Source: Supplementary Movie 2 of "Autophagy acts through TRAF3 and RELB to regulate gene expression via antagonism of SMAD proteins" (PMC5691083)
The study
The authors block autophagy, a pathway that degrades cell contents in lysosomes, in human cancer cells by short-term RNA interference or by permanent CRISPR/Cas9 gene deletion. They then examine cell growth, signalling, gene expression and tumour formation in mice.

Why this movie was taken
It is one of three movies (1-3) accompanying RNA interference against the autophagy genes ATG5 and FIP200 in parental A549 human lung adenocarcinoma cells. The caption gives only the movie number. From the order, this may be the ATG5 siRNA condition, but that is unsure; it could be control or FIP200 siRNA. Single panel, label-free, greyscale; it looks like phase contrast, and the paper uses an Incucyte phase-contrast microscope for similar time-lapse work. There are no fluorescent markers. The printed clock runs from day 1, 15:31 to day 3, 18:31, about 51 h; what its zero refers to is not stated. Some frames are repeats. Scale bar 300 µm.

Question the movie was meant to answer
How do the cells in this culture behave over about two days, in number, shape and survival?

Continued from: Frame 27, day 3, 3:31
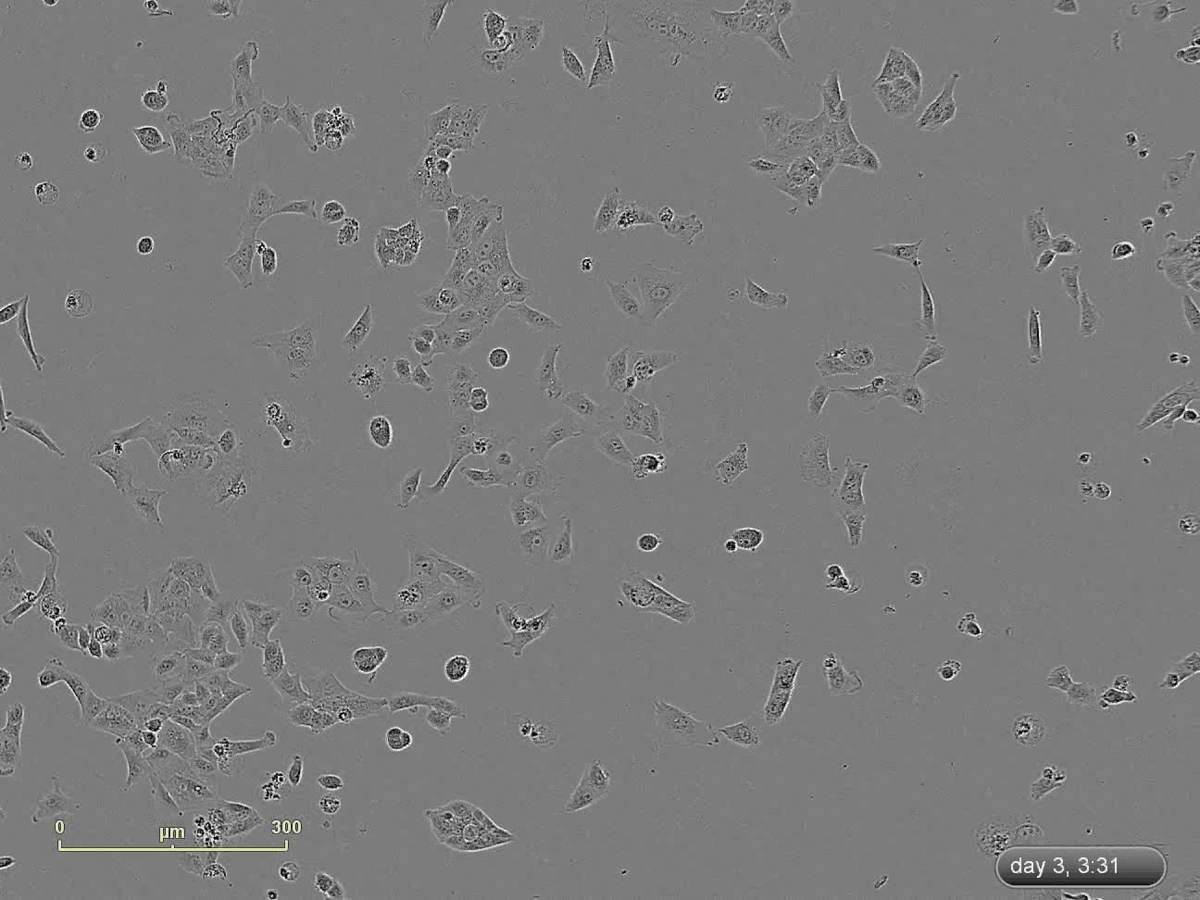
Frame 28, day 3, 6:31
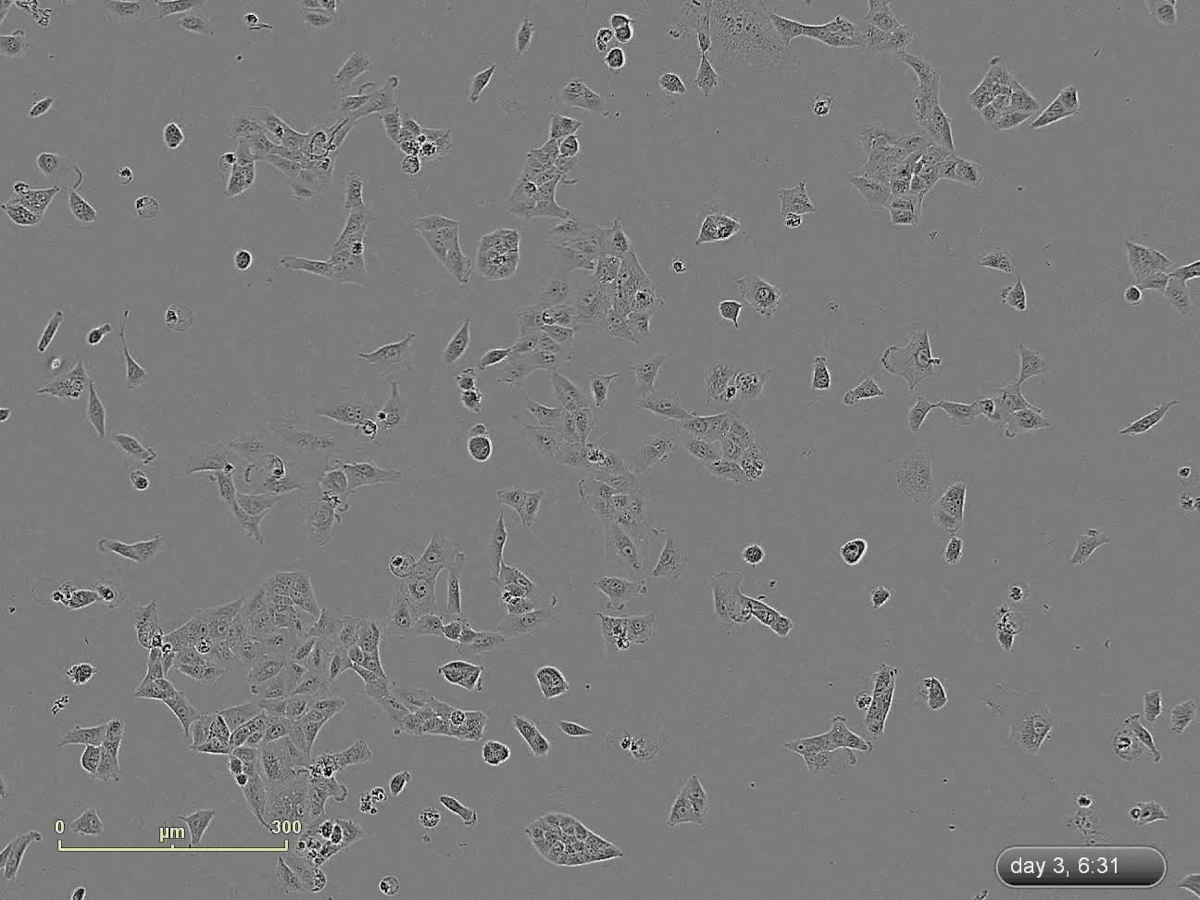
The culture is still regrouping and growing, and several cells that looked doomed turn out to be alive. After allowing for another stage shift, the lower-left islands close most of the gap between them and pack into one sheet of small polygonal cells, through migration, recent divisions or both. The two elongated cells at the sheet's trailing strip detach as separate spindles, so its junctions remain easy to break.

A round cell beside the central column gives way to a flat, triangular one. Upper left, a clump that was knobbly three hours ago now shows as tightly packed polygonal cells with a smooth outline, so its granular texture came from contracted, blebbing cells that can recover. The two compact bodies right of the sheet turn angular and show several domains inside, which strengthens the reading of small, tightly joined colonies.

Other cells remain in doubt or die. Left of the central patch, the round cell has stayed rounded for about six hours; its earlier intact nucleus makes mitotic arrest unlikely and leaves poor adhesion or early death. A larger cluster of fragments on the sheet's lower edge suggests fresh apoptosis.

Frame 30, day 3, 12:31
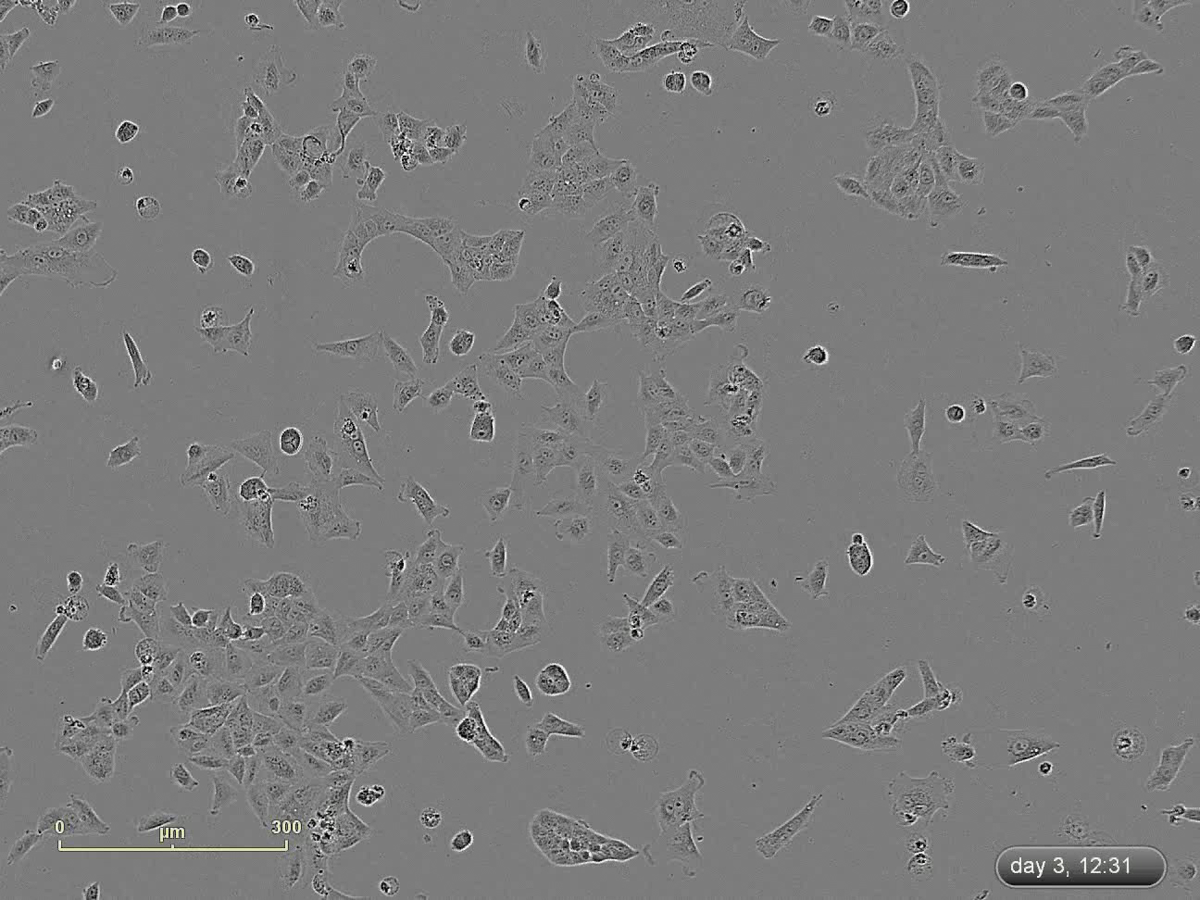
The culture still expands mainly by attached cells merging and adding neighbours. The lower-left sheet links with the groups beside it and fills with more small polygonal cells. Several compact cells along its upper edge may be recent daughters, though incoming cells could also contribute. The two groups left of the central column spread toward each other, and the tightly packed one opens into a continuous arch, so its cells had kept their motility and capacity to form contacts.

Mitosis is now seen directly: among broad, flat cells above the sheet, one has rounded up and carries a sharp, three-armed dark figure. Such a Y shape suggests chromosomes held on a three-pole spindle, a common error in cancer cells with extra centrosomes. At upper centre, two neighbouring cells flatten side by side and then both round up within three hours, so rounding here is reversible; entry into mitosis or shared contraction could cause it.

The long-rounded cell left of the central patch now has a flatter, angular base, which weakens the reading of early death. A compact body right of centre again carries a small dark sphere, probably an attached dying cell or fragment. The fragment cluster at the sheet's lower edge persists and lengthens, so losses continue beside growth.

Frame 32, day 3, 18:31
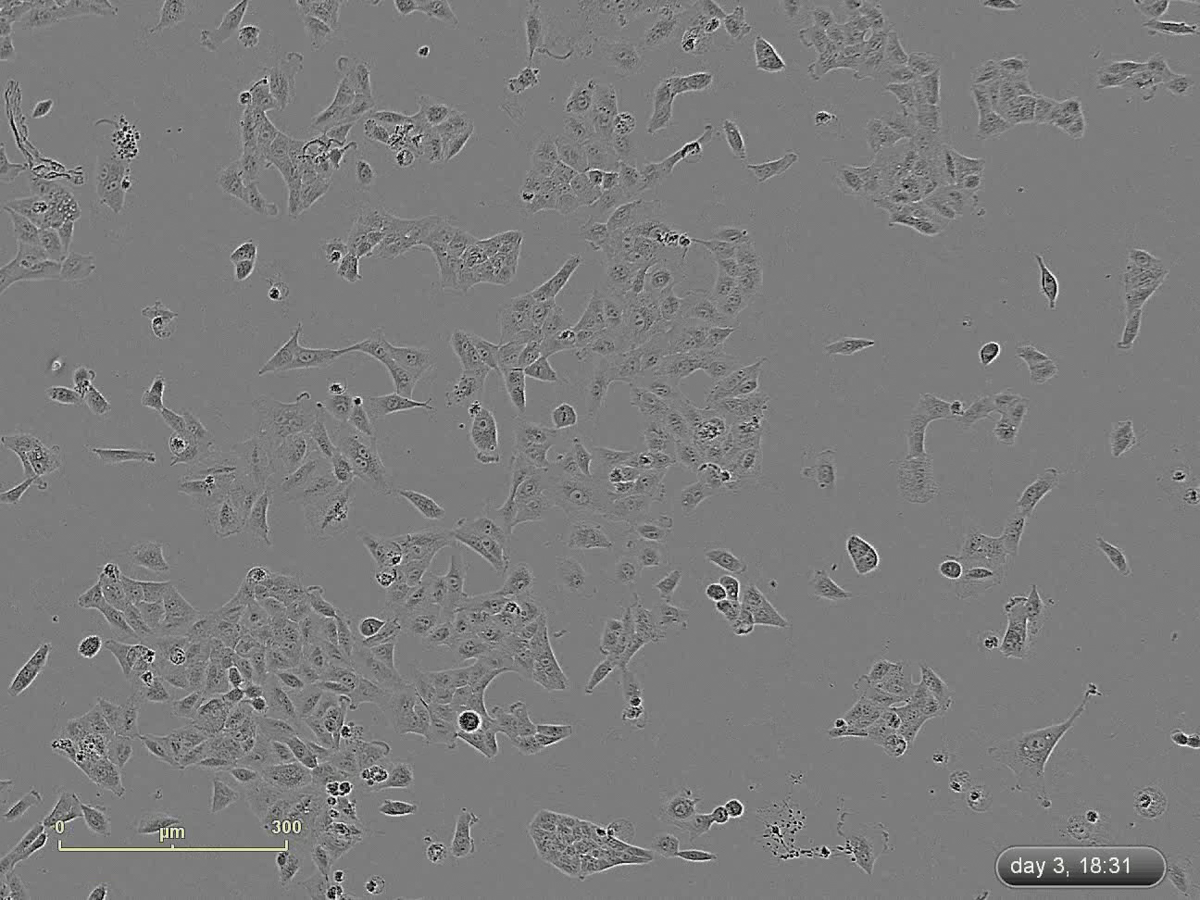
Over these last six hours division, respreading and merging again outpace death, so living cells cover more of the plastic at the end, about 40% of the field against 35%. The rounded cell with the three-armed chromosome figure is gone; a very broad, flat cell with what look like three nuclei lies at its place. The likely story is that chromosomes separated three ways but the cell failed to cleave fully, leaving one multinucleate cell, though three-hour gaps hide the division itself. The two cells that had rounded up at upper centre rejoin and spread. The arch breaks and re-forms, while the central strip fuses with the patch below.

The long-rounded cell left of that patch is now elongated with a visible nucleus and a flat foot, so it is viable and its rounding was a long loss of spreading, not death. The compact body right of centre has shed its small dark sphere and broadened; a faint line inside suggests more than one cell.

Losses continue. At upper left a compact round cell bursts into a scatter of small dark bodies within three hours, a clear case of apoptotic fragmentation, and similar fragments replace a spindle near the lower edge. Growth thus persists beside death, but without a matched control the siRNA's effect remains unknown.

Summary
A549 cells grip the plastic through adhesions, crawl with actin, divide and join neighbours through cell-cell junctions. Population growth depends on whether division outpaces loss. The recording starts earlier, at day 0, 0:00, with mostly rounded, isolated cells; the area they occupy rises only from about 10% to 15% of the field by day 1, 15:31. Then the culture was sparse: flat cells and small islands lived beside fragmented cells and swollen corpses. Through day 2, 9:31, living cells scattered, regrouped and probably divided, while several dying cells progressed to apparent membrane failure. By day 2, 15:31, one cell had gone from a banded, rounded mitosis to two joined daughters. By day 3, 6:31, the lower-left sheets had nearly fused, and some knobbly cells had resolved into living, tightly packed groups. At day 3, 12:31 a mitotic cell showed a three-armed chromosome figure. By day 3, 18:31, the central strip and its patch formed one broad sheet and the lower-left islands another, through division and merging, with debris still accumulating. Autophagy normally recycles cell contents through lysosomes, with ATG5 and FIP200 acting in autophagosome formation. Nothing in this movie reports whether autophagy was blocked.

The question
The movie answers partly. Number clearly rises: scattered cells at day 1, 15:31 become large multicellular sheets by day 3, 18:31, and occupied area grows steadily from about 15% to 40%, a measure that includes spreading and debris as well as division. Shape stays flat, polygonal or spindle-like in most cells, with reversible rounding and remodelling of contacts. Most cells apparently survive, but patchy death recurs throughout, as swelling (day 2, 3:31 and 15:31) and as fragmentation (day 3, 15:31). Death rate is not measured, since round or granular bodies can be dividing cells, contracted cells, tight clusters or corpses. The movie cannot say whether siRNA changed growth or death. Movie 3, whose condition is also unstated, rises similarly (about 12% to 34%), but neither is a labelled control, and no knockdown evidence is shown.

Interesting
1. A compact, smooth-edged colony at lower centre traces back to one isolated cell at day 0, reaches about eight cells by day 2, 18:31 and many more later, while other islands scatter. It is very probably clonal; its area doubles in roughly a day between day 1, 15:31 and day 3, 12:31. Smaller tight clusters grow nearby. They resemble holoclones, the tight, smooth colonies described in DU145 cells, where shape did not prove stemness (PMC3935944); A549 also has epithelial holoclones (PMC11493642). Stronger E-cadherin adhesion is a guess. Lineage tracking, E-cadherin staining and measuring knockdown in these colonies would test this.

2. One cell left of the central patch rounds after its neighbour fragments and takes about nine to twelve hours to become flat-footed again, with a nucleus visible at several points. This favours lost adhesion over mitotic delay. Another round cell, at upper left, persists for nine hours and then bursts. Imaging every few minutes with labelled histone and a caspase reporter, in control and siRNA cells, would show what decides recovery or death.

3. A few very broad, flat cells persist among smaller neighbours, and the three-armed mitosis seems to leave another such cell with several nuclei. In other cancer lines, polyploid cells formed by failed cytokinesis divide multipolarly more often (PMC6721694), so some broad cells here may be polyploid (moderate to low confidence); senescence or simple spreading could also explain them. DNA content, centrosome counts, senescence-associated β-galactosidase and EdU incorporation would distinguish these.

